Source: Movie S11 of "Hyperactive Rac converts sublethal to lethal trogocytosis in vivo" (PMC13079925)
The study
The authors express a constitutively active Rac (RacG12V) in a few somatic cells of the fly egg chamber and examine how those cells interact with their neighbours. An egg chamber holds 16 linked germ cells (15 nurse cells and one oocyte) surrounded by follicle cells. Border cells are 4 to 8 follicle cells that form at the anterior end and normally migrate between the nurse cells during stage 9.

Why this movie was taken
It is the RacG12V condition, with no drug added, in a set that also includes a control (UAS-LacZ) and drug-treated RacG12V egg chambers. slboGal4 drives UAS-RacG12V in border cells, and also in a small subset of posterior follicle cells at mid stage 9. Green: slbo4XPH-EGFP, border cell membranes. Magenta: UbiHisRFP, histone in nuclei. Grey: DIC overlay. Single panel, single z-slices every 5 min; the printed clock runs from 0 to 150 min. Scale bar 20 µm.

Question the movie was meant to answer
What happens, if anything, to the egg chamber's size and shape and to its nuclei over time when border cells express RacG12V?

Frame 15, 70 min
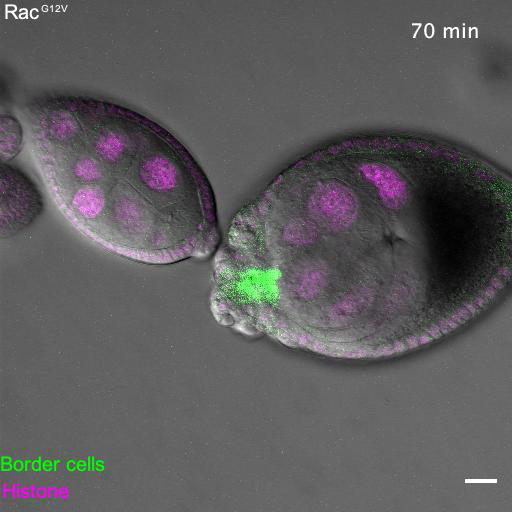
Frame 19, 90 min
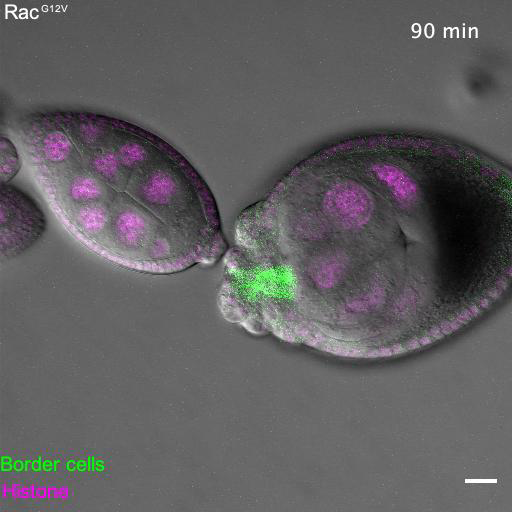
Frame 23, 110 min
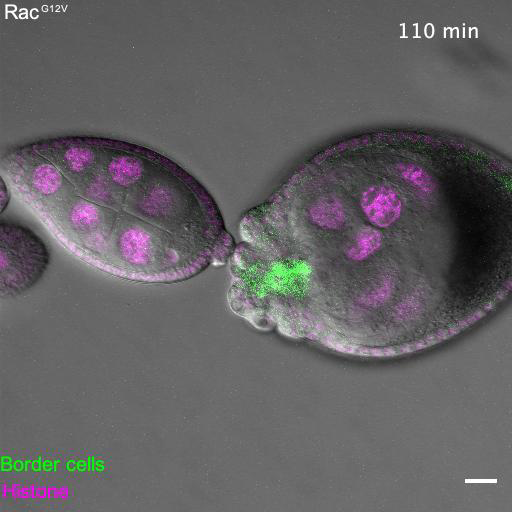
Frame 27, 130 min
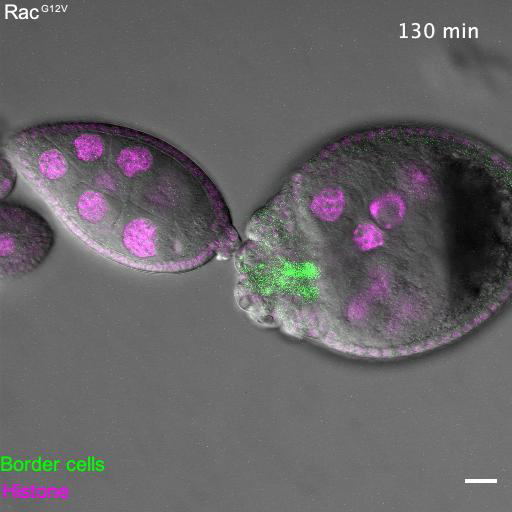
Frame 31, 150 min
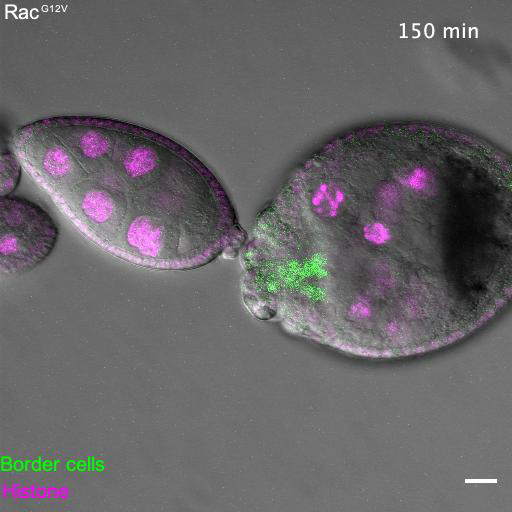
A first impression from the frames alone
Nurse cell nuclei condense one after another, and the nucleus closest to the border cells is not first. Frames: two middle nuclei clump at about 105-110 min, whereas the foremost one stays fairly even until about 125-130 min, becomes a network at about 135-140 min and beads at 145-150 min. If border cell contact directly triggered each neighbour's death, the nearest would be expected to change first. Established knowledge: nurse cells share cytoplasm through ring canals. Inference: the death signal may enter elsewhere, travel through those bridges, or act on the most strained cell. One plane samples only a few of the 15 nurse cells.

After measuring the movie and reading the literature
Nurse cell nuclei condense in turn, not together
In one dying fly egg chamber, two of three well-followed nurse cell nuclei condensed about 20 minutes before the third, but the nucleus that had been nearest the border cells was one of the early two, and the source paper already reports staggered death.

When border cells carry active Rac, the egg chamber shrinks and its nurse cell nuclei then condense. The first reader saw the nuclei change one after another in Movie S11 and thought the one closest to the border cells was late, suggesting that death enters elsewhere.

What could not be tested comes first. No movie here maps the ring canals, restricts Rac to one end or times all 15 nuclei. Only three nuclei in one plane of one chamber can be followed well.

The staggering holds for those three. The upper-middle nucleus and the one straight ahead of the border cells brighten between 95 and 110 min; the upper foremost one brightens between about 115 and 140 min. A whole-nucleus unevenness measure gives 110, 115 and 135 min. A stricter measure that leaves out the nuclear rim does not confirm the full order: only the late nucleus clearly exceeds healthy neighbours, at 135 min, and the one straight ahead never does. That one brightens and shrinks rather than visibly coarsening. The late nucleus also drifts into the plane, though its edge was already sharp at 100-115 min. The control shows no condensation.

The label 'closest' does not hold. From 60 to 95 min the nearest nucleus is the one straight ahead, 6-10 um from the green cluster, and it belongs to the early pair. By 105 min it and the late nucleus are equally far. The other early nucleus is about 46 um away. So in this plane distance does not order the three nuclei, but the nearest was not spared.

Other movies are mixed. In S9 all five measured nuclei lose nuclear GFP in order from the oocyte side forward, 80 to 96 min, which is leakage and not condensation. S4 is nearly synchronous. In S7 a touched nucleus coarsens first, as the paper says, while a second touched nucleus stays even to the end.

The source paper already scores synchronous and asynchronous chambers (Fig. 3F), titles S9 as posterior nuclei leaking first, and shows caspase in posterior follicle cells before germline death. Figs. 5, 7, S1 and S3 add no order of nuclei. Shared death among linked germ cells is known from testis, and asynchronous nurse cell death has been reviewed.

Seen: staggered condensation of three nuclei. Inferred: a local start with spread through shared cytoplasm. What is left as new is only this chamber's own order, which is too little to overturn the contact model.

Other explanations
1. Contact starts death in the touched cell, then spread (the paper's reading). For: B, nearest beforehand, is in the early pair; S7 touched-upper nucleus coarsens first. Against: C, 46 um off in plane, goes as early as B; in S7 the second touched nucleus stays even to the end (0.13). Contact out of plane not excluded. About 45%, overlapping the best explanation (it is one version of a local start plus spread).
2. Posterior slbo-expressing follicle cells start it. For: S9 5 of 5 order; caspase in posterior follicle cells before germline death, Fig. S5B. Against: P cannot be ranked in S11; S4's upper posterior nucleus is among the last. About 20% for S11.
3. Focus makes A look late. For: A enters the plane at 95-105 min and brightens. Against: edge steepness unchanged. About 15-20%.
4. Most strained nucleus first. Against: C is round and early; P is flattened but unranked. Not tested quantitatively. About 10%.

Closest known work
PMC13079925 (source, opened): nearest. Same staggered death and spread, posterior-first leakage in S9. Left over: S11's own order, 3 nuclei in 1 chamber.
PMC8228772 (opened): mid-oogenesis death synchronous, developmental nurse cell death asynchronous; no Rac and no order by border cell distance.
PMC5577909 (opened): linked spermatogonia share a death signal through the fusome; argues open ring canals alone may not suffice. Testis, DNA damage.
PMC6613820, PMC11734916: search results only, not opened.

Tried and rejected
'Closest nucleus' label: rejected by distance. My earlier statement that a distal nucleus leads a touched one in S7: withdrawn; fixed windows show brightening together and the touched one coarsening first. Clumping texture as the sole timing measure: rejected, it does not separate B or C from healthy nuclei. General posterior-to-anterior wave: fits S9, not S4. Defocus as the whole cause: unlikely. Merged segmentations in checks not used.

